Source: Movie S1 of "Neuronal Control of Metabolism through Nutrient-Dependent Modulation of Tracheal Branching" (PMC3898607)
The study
The authors ask how diet affects the branching of the tracheae (oxygen-delivering tubes) of Drosophila, and whether neurons that make insulin-like peptides are involved. One such group, the Ilp7 neurons, lies in the posterior ventral nerve cord and sends axons to the hindgut.

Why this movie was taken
To record Ilp7 neuron activity in a living larva given food. An immobilised third-instar larva (72 h after egg laying), glued to an agar pad under a microfluidic chamber, expresses the calcium sensor GCaMP3 and a membrane red fluorescent protein from Ilp7-GAL4. Only the GCaMP channel is shown, apparently in false colour: red is low calcium, yellow/white is high. Cell bodies are imaged. Liquid yeast suspension was pumped in about 2 min after recording began; its arrival is not known to be marked in the file. Widefield, 40x, one image every 0.5 s; whether the movie keeps every image or is trimmed is not stated. No clock or scale bar is visible in the two frames checked. Identification rests on file order and caption.

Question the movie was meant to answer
Does GCaMP signal in Ilp7 cell bodies change when the larva is presented with yeast, and if so how?

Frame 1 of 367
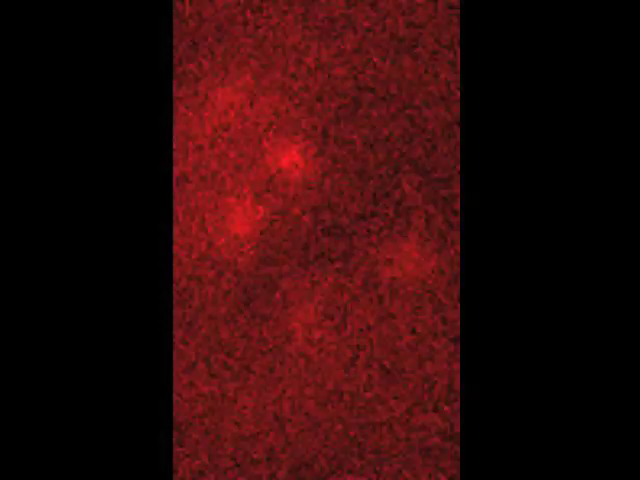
The Ilp7 neurons are at or near rest in this first frame, with low calcium in the few cell bodies that can be made out. These peptidergic neurons sit in the posterior ventral nerve cord and send axons to the hindgut, where they could release insulin-like peptide 7. In neurons generally, firing opens voltage-gated calcium channels, and the calcium that enters at terminals triggers release of peptide-filled vesicles. GCaMP3 brightens when it binds calcium, so its signal in the soma is an indirect, slow readout of firing and does not show secretion itself.

The experiment asks whether these cells change activity when yeast reaches an intact larva. Any response could begin with taste or smell and arrive through synapses, or follow swallowing and gut or nutrient signals; its delay may help separate these.

Two neighbouring somata stand out modestly from the background, a third lies fainter across from them, and other hazy patches may be deeper cells. All stay at the low end of the calcium scale. Unequal brightness could reflect resting calcium, sensor expression or depth in this widefield view, so each cell must be compared with itself. If every image was kept, yeast would arrive around frame 240; this frame is therefore probably the pre-food baseline.

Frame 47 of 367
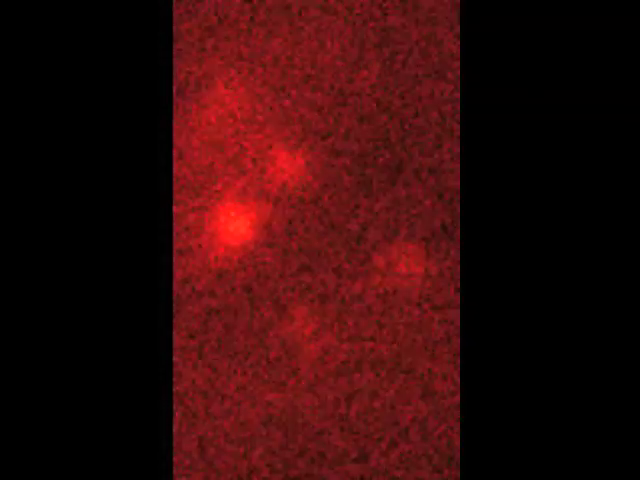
The Ilp7 neurons are not silent without food: two neighbouring somata show a calcium rise while the movie is captioned "no yeast", until about frame 30. Both are dim at first, then brighten together from about frame 19 and share a first peak near 22. They then part. The upper soma falls, while the lower one dips slightly and climbs to a higher peak at 28, its centre passing mid-scale. The upper soma has a second, smaller rise near 34, and the lower one a brief rise at 46. At 47 the upper soma is back near its starting level and the lower one is still above it. The fainter cells across from them barely change.

Their joint onset probably reflects a burst of firing driven by shared input, perhaps from motor or sensory circuits in the nerve cord, though electrical coupling is also possible. The later divergence suggests that each cell also has its own input or excitability. A shift in focus could brighten both at once, but explains their separate later courses less well.

This spontaneous activity sets the bar: a yeast response must be larger, longer or involve more cells. The caption now supports the earlier baseline guess directly.

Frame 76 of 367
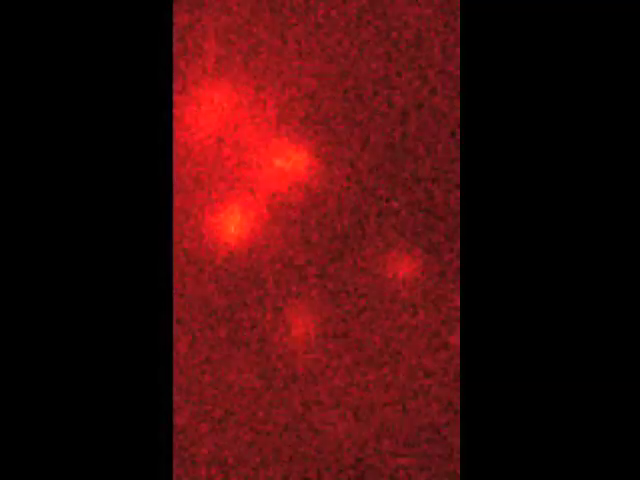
The Ilp7 neurons on one side of the field are firing in repeated bouts, and in the last two the lower soma of the neighbouring pair leads. It is high first, at frame 46; about five frames later its neighbour and the hazy patch beyond it rise while the first soma declines. The lower soma brightens alone around frame 70, and by 76 the others have joined more strongly than before, as it rises again. The order is not fixed, because both somata rose together near frame 19. The patch's repeated rises support the guess that it is one or more deeper cells. The two cells across from them change little.

The lower soma's peaks at 28, 46 and 70 are 18 and 24 frames apart (9 and 12 s if no images were dropped), loosely rhythmic at best. The drive could come from motor circuits, which generate waves in the larval nerve cord. Motor neurons of the larval hindgut and anal sphincter show calcium peaks about every 38 s (PMC4244571), so that slower cycle fits less well. Body movement could contribute through focus, but fits the staggered rises less well.

The "no yeast" caption has faded, so pre-food status rests on expected timing.

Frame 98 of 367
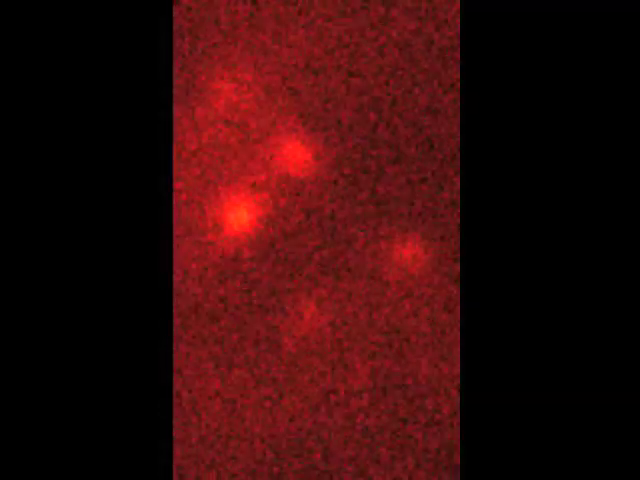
The Ilp7 neurons on the active side finish one bout and fire again soon after, still before yeast is expected. Both neighbouring somata peak together near frame 79, and the hazy patch and upper soma then fall back by 87. The lower soma alone rises briefly at 84. From 89 calcium climbs again in the patch and the tissue joining it to the upper soma, which rises only modestly, while the lower soma recovers to nearly its height at 79. It holds near that level through 95 and is falling by 98.

Rises now only 5 to 9 frames apart weaken any regular rhythm, and the two somata peaking together near 79 is another exception to the lower soma leading.

The haze collapses between frames 92 and 94 while the lower soma stays high. It may include neurites, which generally clear calcium faster than somata, or deeper cells. Defocus could blur the upper soma, but the lower one stays compact. The two cells across from them take no clear part, so the drive is probably local or one-sided.

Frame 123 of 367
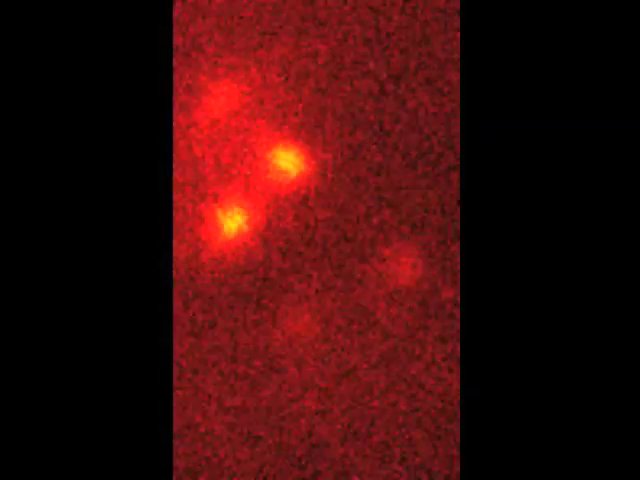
The Ilp7 neurons on the active side fire two more bouts, and the second is much stronger. Both somata are dim by frame 102. The lower soma rises first and peaks near 104, and the upper soma and hazy patch follow at 106; all then fall to a low by about 115 to 117. Calcium climbs again from 118, fastest in the lower soma, which reaches the upper part of the scale by 121. The upper soma catches up by 123, and both are then at their highest in this interval.

Because this rise begins after calcium had dropped, leftover calcium from the previous bout is unlikely to explain its height; a longer or more intense burst is more likely. The lower soma's lead of one or two frames (0.5 to 1 s if no images were dropped) in both bouts suggests shared drive that it reaches, or responds to, slightly sooner. The lead is a tendency, as some earlier bouts began or peaked together.

The two cells across from them stay low, arguing against a lighting change. The whole tissue shifts slightly by frame 102, when the somata are dim, so sideways movement alone does not explain the brightening, though focus might contribute.

Yeast is not yet expected, unless the movie is trimmed, so this probably raises the bar for a food response.

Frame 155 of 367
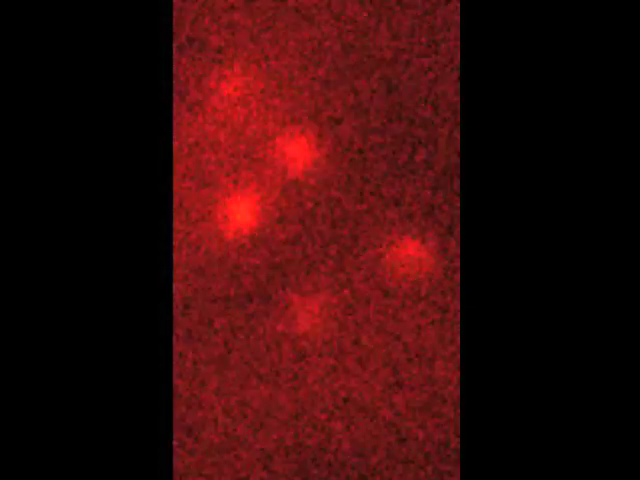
The Ilp7 neurons on the active side fire two strong bouts and then quieten, while one cell across from them takes a weak part. The lower soma is still climbing at frame 128. Both somata drop by about 135, then rise again together, and by 139 the lower one nears the top of the scale, its highest yet. This bout has two humps: both somata sag near 142 to 144 and brighten again, the lower at 144 and the upper at 146. Both are low by 155. The lower cell probably gets stronger or longer drive. Because it had not fully recovered at 135, residual calcium may add to this peak.

The cell across rises modestly during the bout, peaking near 145, dips, and is raised again at 154 to 155, though still low on the scale; its companion barely changes. The strongest bout so far may therefore spread weakly to the other side, although the tissue has also moved, so a tilt in focus could contribute.

Yeast is still not expected if no images were dropped, so even near-maximal calcium may be spontaneous. Peak height in one cell would then be a poor test of a food response.

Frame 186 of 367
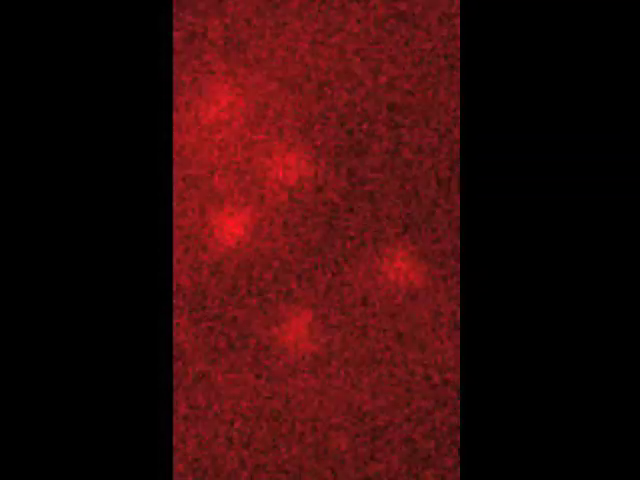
The Ilp7 neurons leave their run of strong bouts and settle into a quiet spell. A small final rise appears at frame 160, when the upper soma and the hazy patch brighten but the lower soma does not. All three fade by about 171, and through 186 both somata stay low, without another clear bout.

The strong drive has probably lapsed, leaving little or no firing. At about 10 s if no images were dropped, this pause resembles the quiet opening and further weakens a regular rhythm. Bleaching or a focus shift after the tissue moved near 165 could lower the signal too, but the cells remain recognisable.

Across from them, the cell that had brightened fades by 171, so its weak participation ends with the run of bouts. Its companion becomes slightly clearer by 181 to 186, which may be focus. Without yeast expected yet, this lull is probably spontaneous, and a low starting point would make a later response easier to detect.

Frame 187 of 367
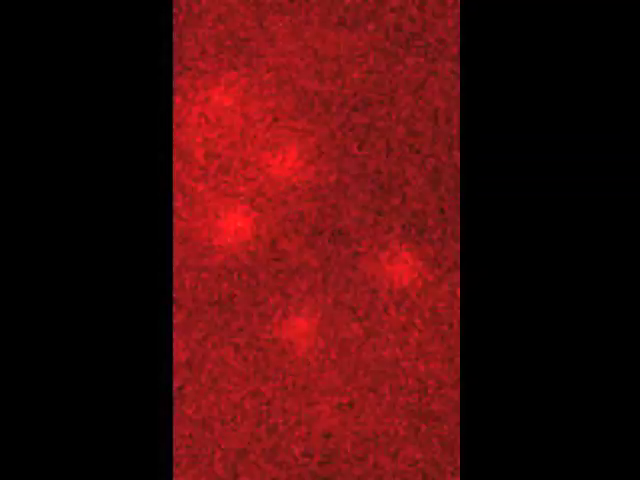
The Ilp7 neurons remain quiet; this frame shows no convincing calcium response. The two somata on the formerly active side, the hazy patch and the two cells across from them all stay low on the scale, standing out from their surroundings about as much as before.

Tissue without visible cell bodies brightens about as much as the somata do, in a single frame. A burst would raise calcium mainly in the firing cells, as in the earlier bouts, so the step is probably not neural. A change in illumination or display, or light scattered or emitted by arriving yeast suspension, could produce it. A join between two recordings is possible too, but the cells do not shift together at this frame, so their positions give it no support.

If the step marks a join or the arrival of fluid, my estimate of yeast near frame 240 is unsafe, and food could already be present. Later rises should be judged against this brighter background.

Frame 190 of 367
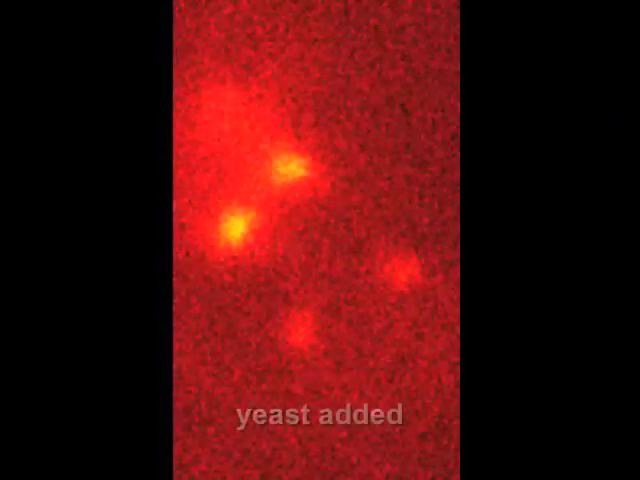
The Ilp7 neurons on the active side begin a new bout just as a faint "yeast added" caption fades in. Both somata and the hazy patch brighten together from frame 188, and by 190 the lower soma is in the upper part of the scale, with its neighbour slightly below. The surrounding tissue and the two cells across from them change much less, so unlike the step at frame 187 this is probably a real calcium rise. Sharper focus may add some height, as the upper soma also becomes more compact.

The caption replaces my estimate of yeast near frame 240, and comes only a frame or so after the background step. Whether the recording was trimmed or the food simply came sooner cannot be told, so the delay since arrival is unknown. If the caption marks arrival itself, a rise within about 1.5 s would suit taste, smell or touch from the flow better than absorbed nutrients. However, the same cells reached similar levels before food, so one bout cannot show a yeast response; longer or more frequent bouts, or recruitment of the quiet cells, would be stronger evidence.

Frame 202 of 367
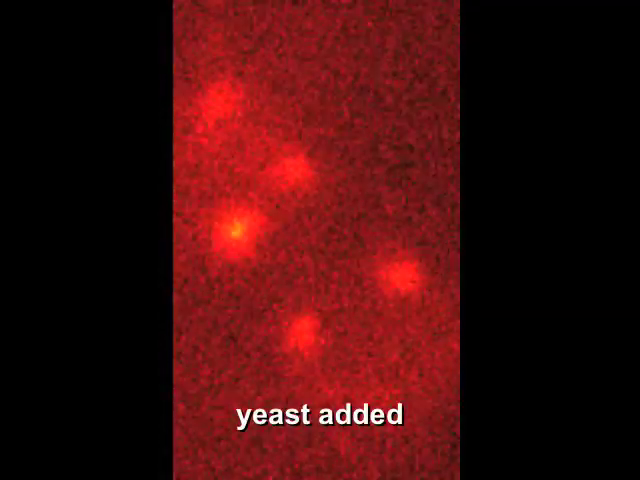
The Ilp7 neurons complete their strongest bout so far, and for the first time the two cells across from the active pair clearly join in. The lower soma reaches the top of the scale at frame 194, when its neighbour also peaks. The cells across rise to mid-scale around frame 196, about 1 s later if no images were dropped. The upper soma then falls quickly, while the lower one declines more slowly and is still slightly raised at 202.

This recruitment fits broader shared drive, perhaps crossing the nerve cord, and is better evidence for a yeast response than peak height alone. However, the hazy patch sharpens into a compact cell body by 194, supporting the deeper-cell guess but also suggesting a focus change. Because it stays distinct as it dims, focus alone does not explain the rise and fall.

The bout lasts about 14 frames, no longer than some before food, so repeated recruitment is the next test.

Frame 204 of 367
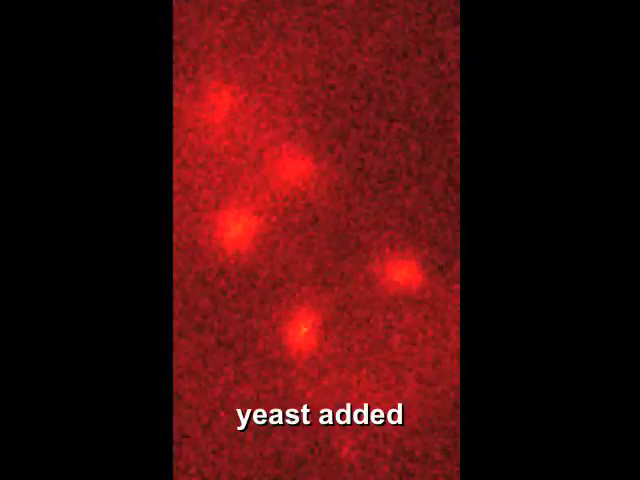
The two Ilp7 neurons across from the active pair begin a second, modest calcium rise while the lower soma of the active pair is still recovering. One of the two brightens step by step from frame 202 to 204, its centre just reaching toward mid-scale, and its companion brightens slightly. The lower soma meanwhile loses its bright centre, and the hazy patch does not rise with them.

This is a first sign of the repeated recruitment I was looking for, about 8 frames after these cells' earlier peak. Because calcium moves in opposite directions on the two sides, the cells across probably receive some drive of their own, rather than only spillover from the active pair's bout. A change in lighting would not do this. All the cells shift slightly together, however, so a tilt in focus could favour one side, and three frames are too few to call it a full bout. A continued climb, then a decline, would be more convincing.

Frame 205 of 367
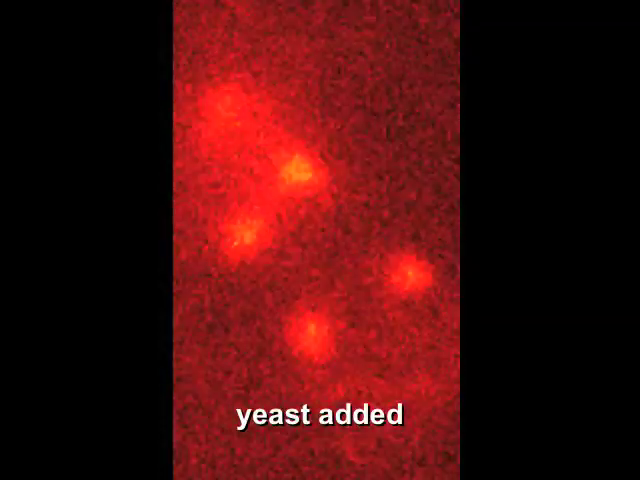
The Ilp7 neurons on the active side abruptly start another bout, about 11 frames after the lower soma's last peak. This time the upper soma leads in height: it was dim at frame 204 and is now well up the scale, while the lower soma regains a bright centre. The hazy patch and the tissue joining it to the pair brighten too, probably reflecting calcium in neurites or deeper cells.

The two cells across also edge upward, continuing the modest rise they began before this bout. The recruitment I saw at frame 196 may therefore be repeating, but the step is small beside the active side's, so the sharp new drive is still mostly one-sided.

All the cells shift together in this same step. Refocusing could sharpen the upper soma, but would not readily add light across the wider tissue on one side only, so a real calcium rise is likely. The movement may mean that a body contraction and this bout share motor drive. Bouts this close together also occurred without yeast, so this onset alone does not show a food response.

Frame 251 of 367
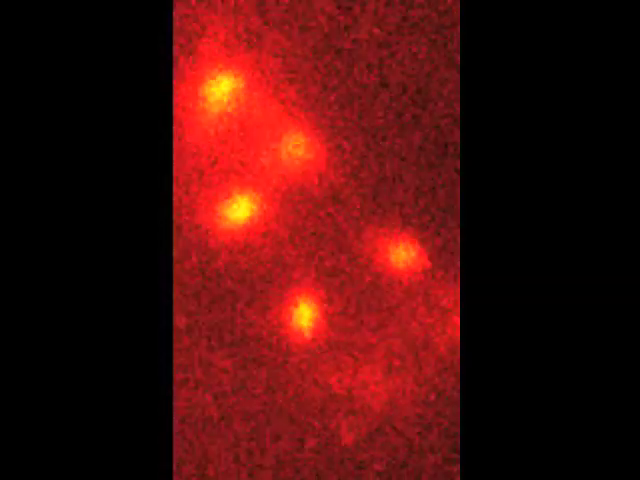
The Ilp7 neurons on both sides of the field are now repeatedly active, and the recruitment of the cells across has become sustained. The bout that began at 205 spreads in order: the upper soma is high by 207, the lower soma and the cell body within the hazy patch by about 209, and the two cells across by 213, roughly 3 s after the upper soma. The active-side trio is low at 220, high at 228, low at 236 and raised again by 243, so its bouts recur about every 16 frames (8 s if no images were dropped). The cells across stay high through 228 and only partly fall by 236. They probably keep firing between bouts or clear calcium more slowly. A diffuse glow has also built up beyond them by about 211 and persists, probably neurites or deeper Ilp7 cells on that side.

At 251 the patch cell is still high while the upper soma fades, so their drive is not identical.

This broader, sustained activity exceeds anything seen before food and supports a yeast response, although fluid flow could also excite the cells. The cells across do not become narrower as they brighten, so better focus probably explains little of their gain, and it would not explain why the trio alone collapses at 220.

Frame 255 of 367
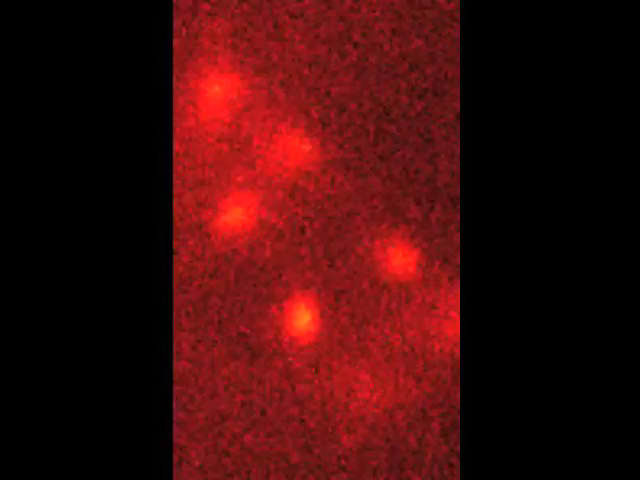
The Ilp7 neurons are coming out of a shared bout, probably because firing has slowed or stopped and calcium is being pumped out or sequestered. The active-side trio falls together but not equally: the upper soma, already dimmer at frame 251, loses its bright centre by 253, while the lower soma and the patch cell step down through 255. The haze joining them also fades step by step through 255, alongside the somata rather than ahead of them. Here it could be neurites that share the same bout, out-of-focus light from the somata, or both.

Of the two cells across, one declines gradually, while the other stays high through 254 and drops only at 255. That later fall again suggests longer firing or slower clearance. Its single-frame drop coincides with dimming of the other cells and a slight tissue shift, so focus may exaggerate the last step.

All five remain distinct, so this looks like a trough within the repeated activity, and does not yet show that the response to yeast has ended.

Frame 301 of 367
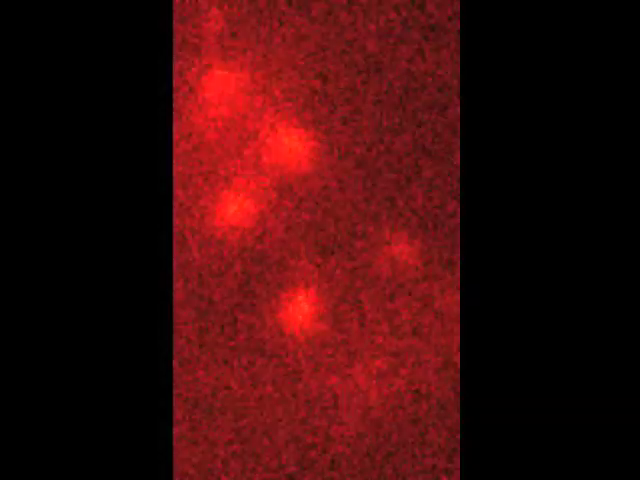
The Ilp7 neurons fire one more shared bout, weaker than those before it, and then fall to much lower activity, so the heightened state since yeast is fading, at least for now. The active-side trio climbs from about frame 262 and peaks near 268 to 270, with the lower soma well up the scale but below its earlier heights. This confirms that frame 255 was a trough. The trio is still raised at 278 but low by 286. Of the two cells across, one brightens again and stays raised through about 279; its companion shows only a slight rise. Both then lose the sustained calcium that had set them apart from their pre-food state, and the diffuse glow beyond them weakens too.

The next rise is small: the upper soma recovers first, by about 291, while the brighter cell across is still dropping, and the others are only modestly raised by 301. Those opposite changes argue against bleaching or dimmer light alone, although blurrier cells suggest that defocus lowers some of the signal.

Sensory adaptation or reduced circuit drive could explain the decline. A pre-food lull also followed strong bouts, so this need not mean the yeast response is over.

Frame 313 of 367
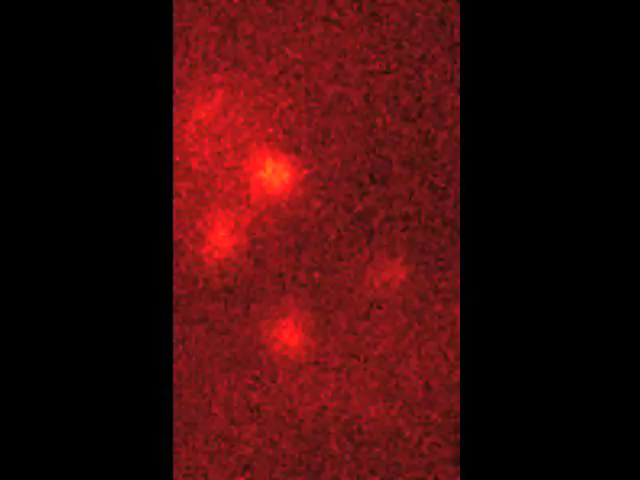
The Ilp7 neurons remain weakly active, and the small rise under way at frame 301 does not grow into a strong shared bout. The upper soma climbs to around mid-scale by 305 and roughly holds there through 313. The lower soma brightens less and wavers. The patch cell fades from 303 and is low by 307, along with some of the surrounding haze. Drive to the trio is therefore probably weak and uneven: modest continued firing could sustain the upper soma while the patch cell slows or stops.

The brighter cell across slips a little further and its companion stays low, so the two-sided, sustained activity seen after yeast has not returned. This supports a fading response, though a lull remains possible.

All the cells shift together between 311 and 313 without a new bout, which weakens my frame 205 suggestion that movement and bouts share motor drive. The shift may blur the patch cell further, but its fall began earlier.

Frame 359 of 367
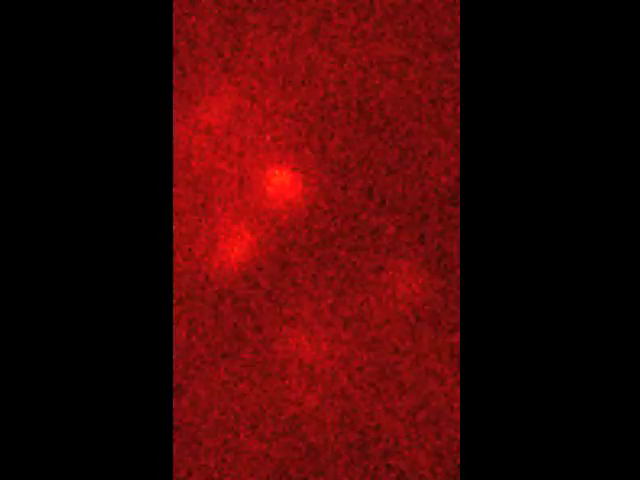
The Ilp7 neurons return to modest, mostly one-sided bouts, much like their weaker pre-food activity. All five cells dim by frame 321 and stay low at 328, ending the weak activity seen at 313. Calcium then rises again in the active-side trio and surrounding haze, peaking near 337 with the upper soma near mid-scale, but the cells across brighten only slightly. The trio is lower by 344. A second small bout raises both somata from about 351, peaks near 356 and is already waning at 359; the patch cell and one cell across join it only faintly.

Shared drive to the trio therefore probably persists, but no longer recruits the other side strongly. This strengthens the case that the broad response after yeast has faded, through adaptation or reduced sensory or circuit drive. Bleaching or defocus may contribute, especially in the cells across, but the rise near 337 shows that the trio can still respond. The display background changes abruptly at 342, so small differences in height across that point are unreliable.

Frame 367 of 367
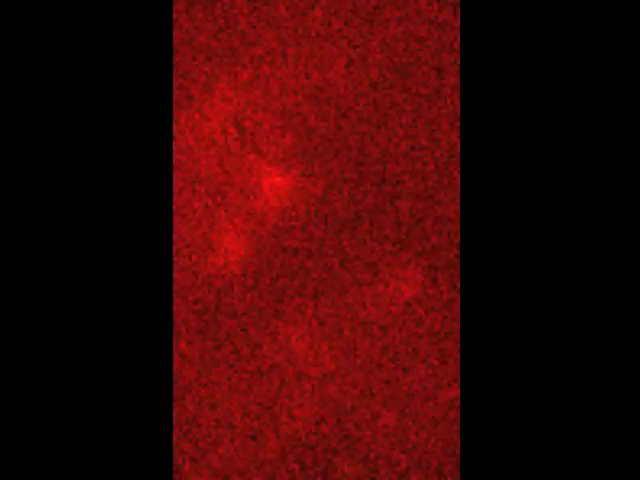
The small bout in the active-side Ilp7 somata dies away, and the movie ends with all five cells at low calcium. The lower soma loses most of its rise by frame 363, while the upper soma declines more gradually through 367. Firing has probably slowed or stopped and calcium is being cleared, with the upper cell perhaps firing slightly longer. The patch cell and the cells across stay faint, so nothing suggests the broad recruitment is returning. Some defocus may contribute, as the somata also lose definition.

Over the whole movie, the somata were spontaneously active before food. After yeast, the neighbouring pair peaked only a little higher than in its strongest pre-food bouts, but the patch cell gained far more, and activity spread to the other side. One of the cells there stayed raised until about frame 279, roughly 45 s after the caption if no images were dropped. This supports a transient response that began quickly, favouring sensory input over absorbed nutrients. One larva, without a visible flow-only control and with an unexplained background step at 187, cannot exclude mechanical stimulation or focus effects.

